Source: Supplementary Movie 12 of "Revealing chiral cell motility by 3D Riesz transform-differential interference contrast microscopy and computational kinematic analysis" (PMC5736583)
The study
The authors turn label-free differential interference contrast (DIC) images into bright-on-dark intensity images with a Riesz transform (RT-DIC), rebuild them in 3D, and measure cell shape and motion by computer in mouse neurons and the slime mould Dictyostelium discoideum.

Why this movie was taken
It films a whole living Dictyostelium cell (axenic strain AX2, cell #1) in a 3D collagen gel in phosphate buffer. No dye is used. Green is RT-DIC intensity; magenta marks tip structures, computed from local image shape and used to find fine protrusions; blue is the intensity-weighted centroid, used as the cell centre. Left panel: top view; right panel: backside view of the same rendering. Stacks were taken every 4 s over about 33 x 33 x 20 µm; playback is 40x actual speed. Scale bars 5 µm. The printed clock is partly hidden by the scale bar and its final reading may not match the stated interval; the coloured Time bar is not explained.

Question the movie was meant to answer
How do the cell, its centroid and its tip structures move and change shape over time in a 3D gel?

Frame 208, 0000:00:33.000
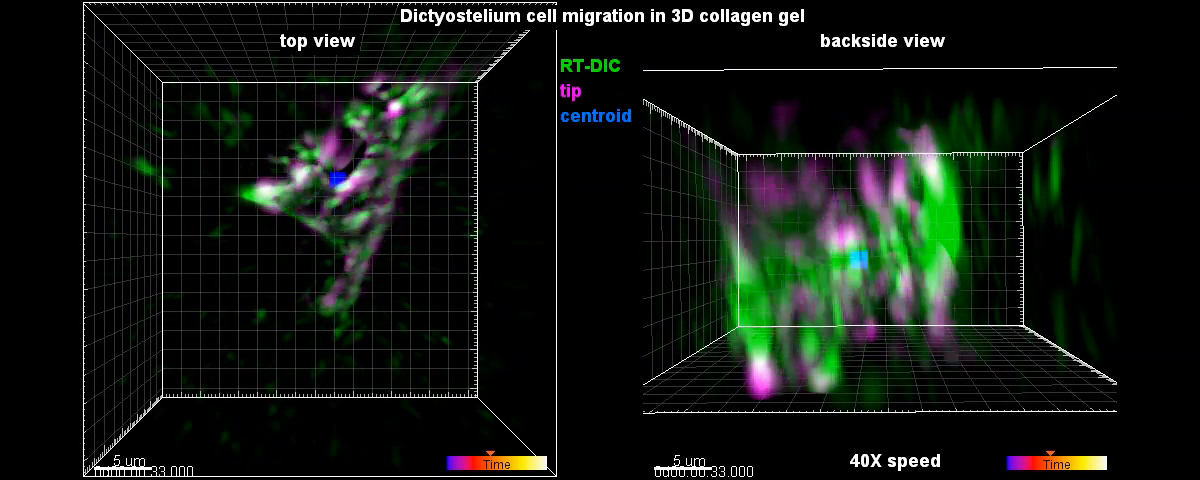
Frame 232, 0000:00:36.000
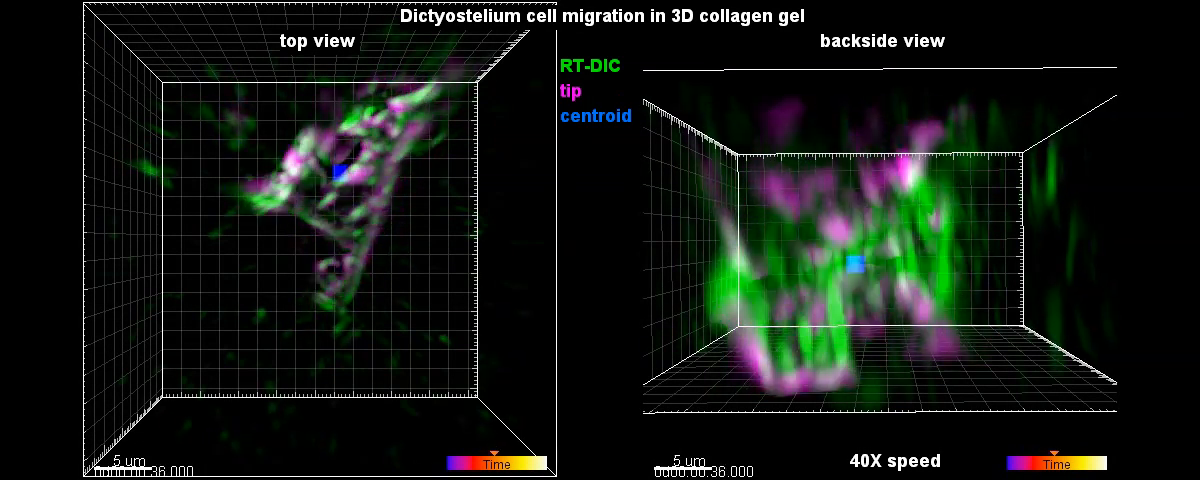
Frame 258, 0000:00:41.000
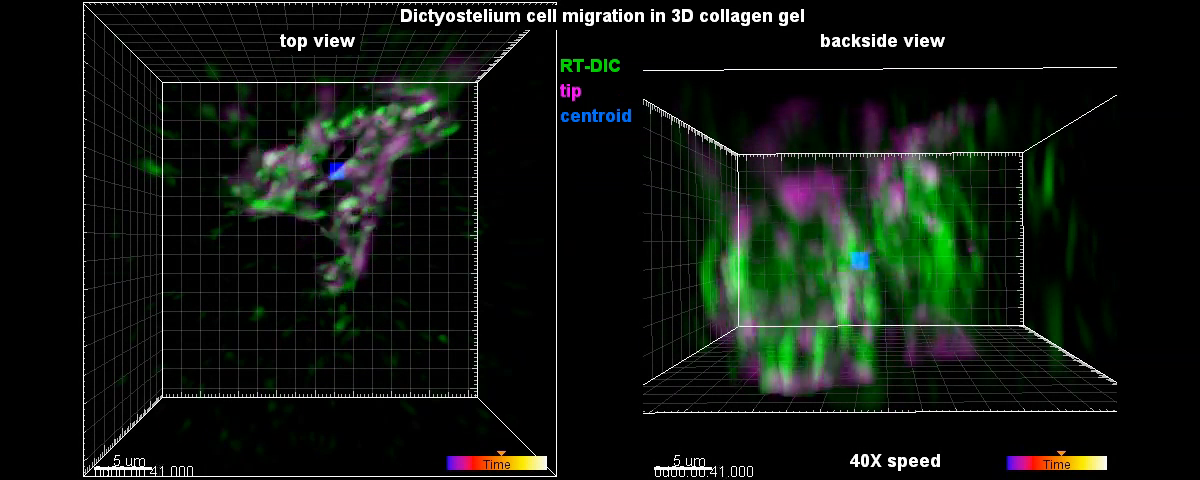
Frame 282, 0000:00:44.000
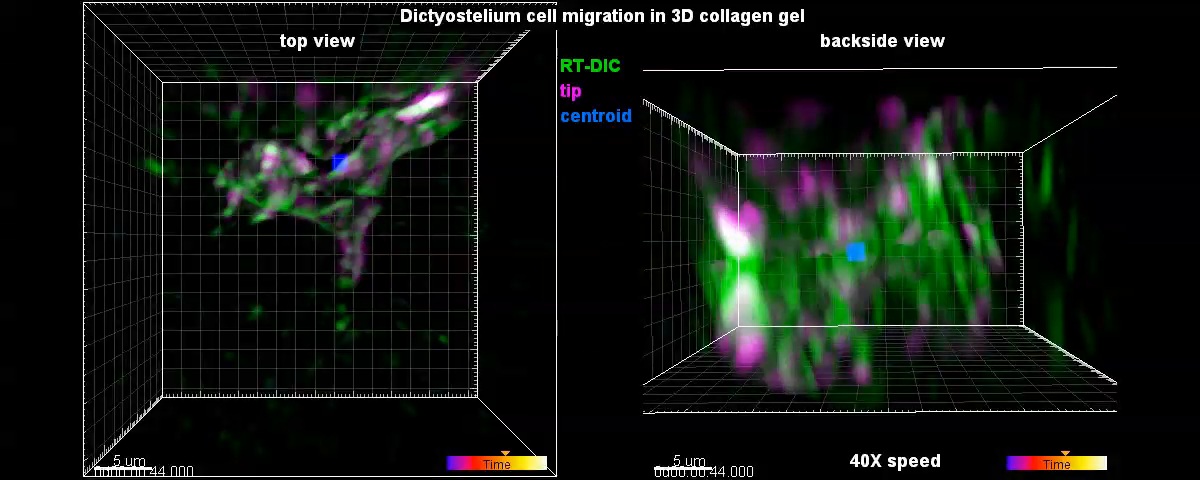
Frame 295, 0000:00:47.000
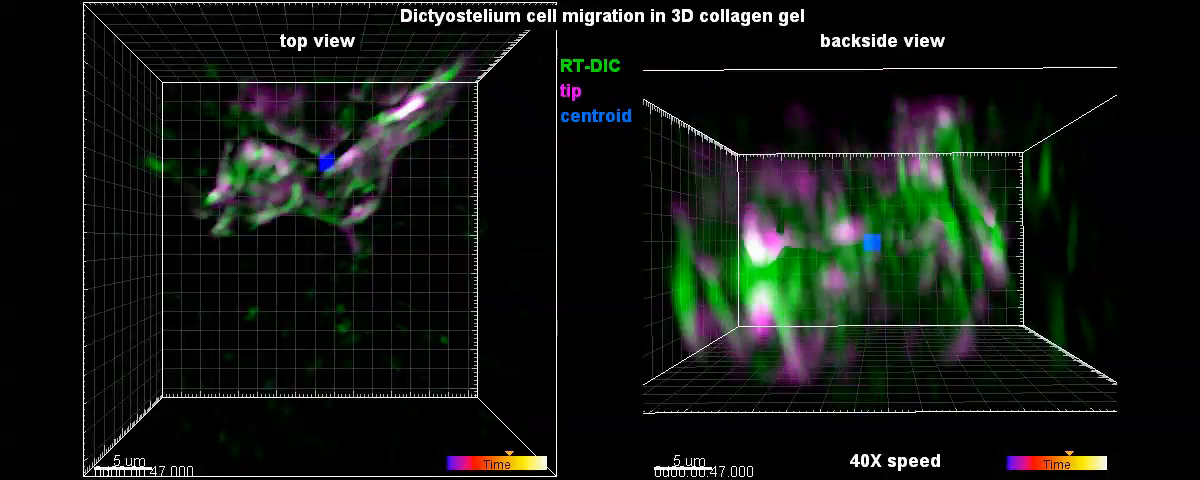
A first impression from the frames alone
Gel is pulled in ahead of the arm, and the arm then extends to the pulled point. Seen: a speck that starts several µm outside the cell drifts about 1.5-2 µm toward the arm by 44-48 s, while specks farther away stay put. The arm's tapered point then shoots out about 3 µm in one or two stacks (54-60 s) and appears to end at or merge with that displaced speck. Inference: a fibre or a protrusion too thin for RT-DIC may carry traction before visible contact. The sudden 'advance' would then be the cell filling along a line that was already tethered and tensed, not new free growth. Gel strain ahead of the arm would therefore precede its becoming the front. The alternative is that the speck is simply brightened or covered by the arriving cell edge.

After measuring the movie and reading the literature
Crawling amoeba draws in gel before reaching it
In one filmed slime-mould cell, a patch of collagen gel moved almost 2 µm toward the cell over about 90 seconds while a visible gap remained, but the arm that later shot out ran past the moved spot and did not end on it.

A Dictyostelium cell in collagen grows a sideways arm. The first reader saw a gel speck drift toward the arm before contact, then the arm shoot out to that speck. In this single cell and single episode, the first half holds and the second does not. No force, adhesion or fibre measurement exists, and no second 3D Dictyostelium time-lapse is supplied, so cause and generality are untested.

The printed clock counts stacks 4 s apart. Speck A is almost still for about 22 stacks, then moves inward from stack 26-28 and reaches 1.93 µm by stack 48 relative to five far specks; baseline scatter is 0.05 µm. The visible cell edge is then about 10-11 µm away, and 3.4-4.6 µm away at stack 50, at two thresholds; the backside view agrees at the higher threshold. No bridge is visible at high gain through stack 47. The backside view shows the same lateral motion with little vertical change, so perspective is not the cause.

A is not alone. Six of seven tracked specks in the upper-left region move inward, against one of the other fifteen by a similar amount, near the tail. Far specks move 0.25 µm or less between stacks 24 and 44. A speck beside the tail is drawn in and comes back. The simplest reading is traction by the cell carried through the collagen network. Against a smooth field, a thin fibre and a faint speck near the arm hardly move. The grip may not be in the arm: the co-moving cluster lies close to another part of the cell.

The arrival differs from the claim. An upper lobe reaches A at stacks 52-53 and withdraws. The tapered spike, at stacks 55-60, passes about 2 µm to the side of A and ends about 3 µm beyond, perhaps at another depth. A moves back about 0.4 µm from stacks 50-55, but release, pushing by the lobe and a Z shift cannot be told apart; after stack 48 the gel or focus seems to rise.

The source paper plots only protrusion velocity and rotation and I found no gel motion in it. Pulling of 3D matrix at protrusions is known in endothelial sprouts (PMC6946139) and cancer cells (PMC9098560), and inward traction is known for Dictyostelium on flat gels (PMC8666840). What is left is one example in 3D collagen. Tracking specks in the raw stacks of all six cells would test it.

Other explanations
1. A thin unseen protrusion or one tensed fibre links the arm to A and guides its growth. For: a gap with pulling; RT-DIC can miss thin structures. Against: B specks about 7-9 µm from A move the same way, no bridge at 7x gain, spike passes beside and beyond A. About 10% as the guiding line; a fibre as part of a network pull fits the main reading.

2. Stage drift or its correction. XY drift is removed as one shift per stack, which cannot move A and B by 1.6-2.1 µm and leave far specks at 0.25 µm or less. Under 3% for stacks 24-48. After 48, lower specks spread outward in the top view and several specks rise in the backside view, consistent with an upward shift of gel or focus; later displacements are unreliable.

3. Perspective from depth motion of A. Backside view shows the same lateral motion with little vertical change. Under 3%.

4. The speck is cell material. It is a stable green body present from stack 0, with no tip signal until the cell arrives. About 5%.

5. Brightening or covering by the arriving cell. True after about stack 54, when tracking degrades; cannot explain stacks 26-48.

6. A's outward move from stack 50 is a push by the arriving lobe, elastic release, or the start of the Z shift. Not separable here.

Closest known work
Nearest by phenomenon: PMC6946139 (opened, passages). Endothelial sprouts in 3D gel, bead displacement down to every 4 s; pulling at protrusions points to the sprout base; beads move toward the protrusion in retraction and away in extension. Differs: multicellular sprouts; here gel moved in while the arm edge was advancing.

Nearest by organism: PMC8666840 (opened, passages). Dictyostelium on flat soft silicone: inward traction associated with individual protrusions, mainly under retracting pseudopods. Differs: 2D, force under the cell.

PMC9098560 (opened, passages): single bladder cancer cells push and pull collagen fibres, including near protrusions; 10 min interval in the passage read. PMC9395190 (opened, passages): fibroblasts pinch a cell-derived matrix with two force dipoles.

Left as new: one example of collagen displacement beyond the visible edge of a Dictyostelium cell in 3D. Nine searches surfaced no paper measuring this, but they match only openly licensed titles and abstracts, so absence is weak evidence.

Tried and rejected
Perspective or depth motion of A: rejected with the backside view. Whole-field drift: rejected with five far specks. Single tether to A: weakened by 6 of 7 co-moving upper-left specks. Arm ending at the speck: rejected by lateral offset and overshoot. My earlier wording that A turned outward before lobe contact: withdrawn, the difference at stack 51 is within noise. Low-threshold gap: unusable early because gel specks are taken for cell; the first mask also lost the arm in some stacks. Backside 'magenta right' measure returned the colour bar, discarded. Inward motion on the opposite side: some backside tracks of modest quality, possibly cell material, not claimed. Growth-cone control: mostly grid lines, and some real fibres moved several to 16 px, so it is not a clean negative control. The two-view depth estimates disagree in absolute value (about 11 against 15.5 µm if the view centre is mid-depth), so only relative depth is used.

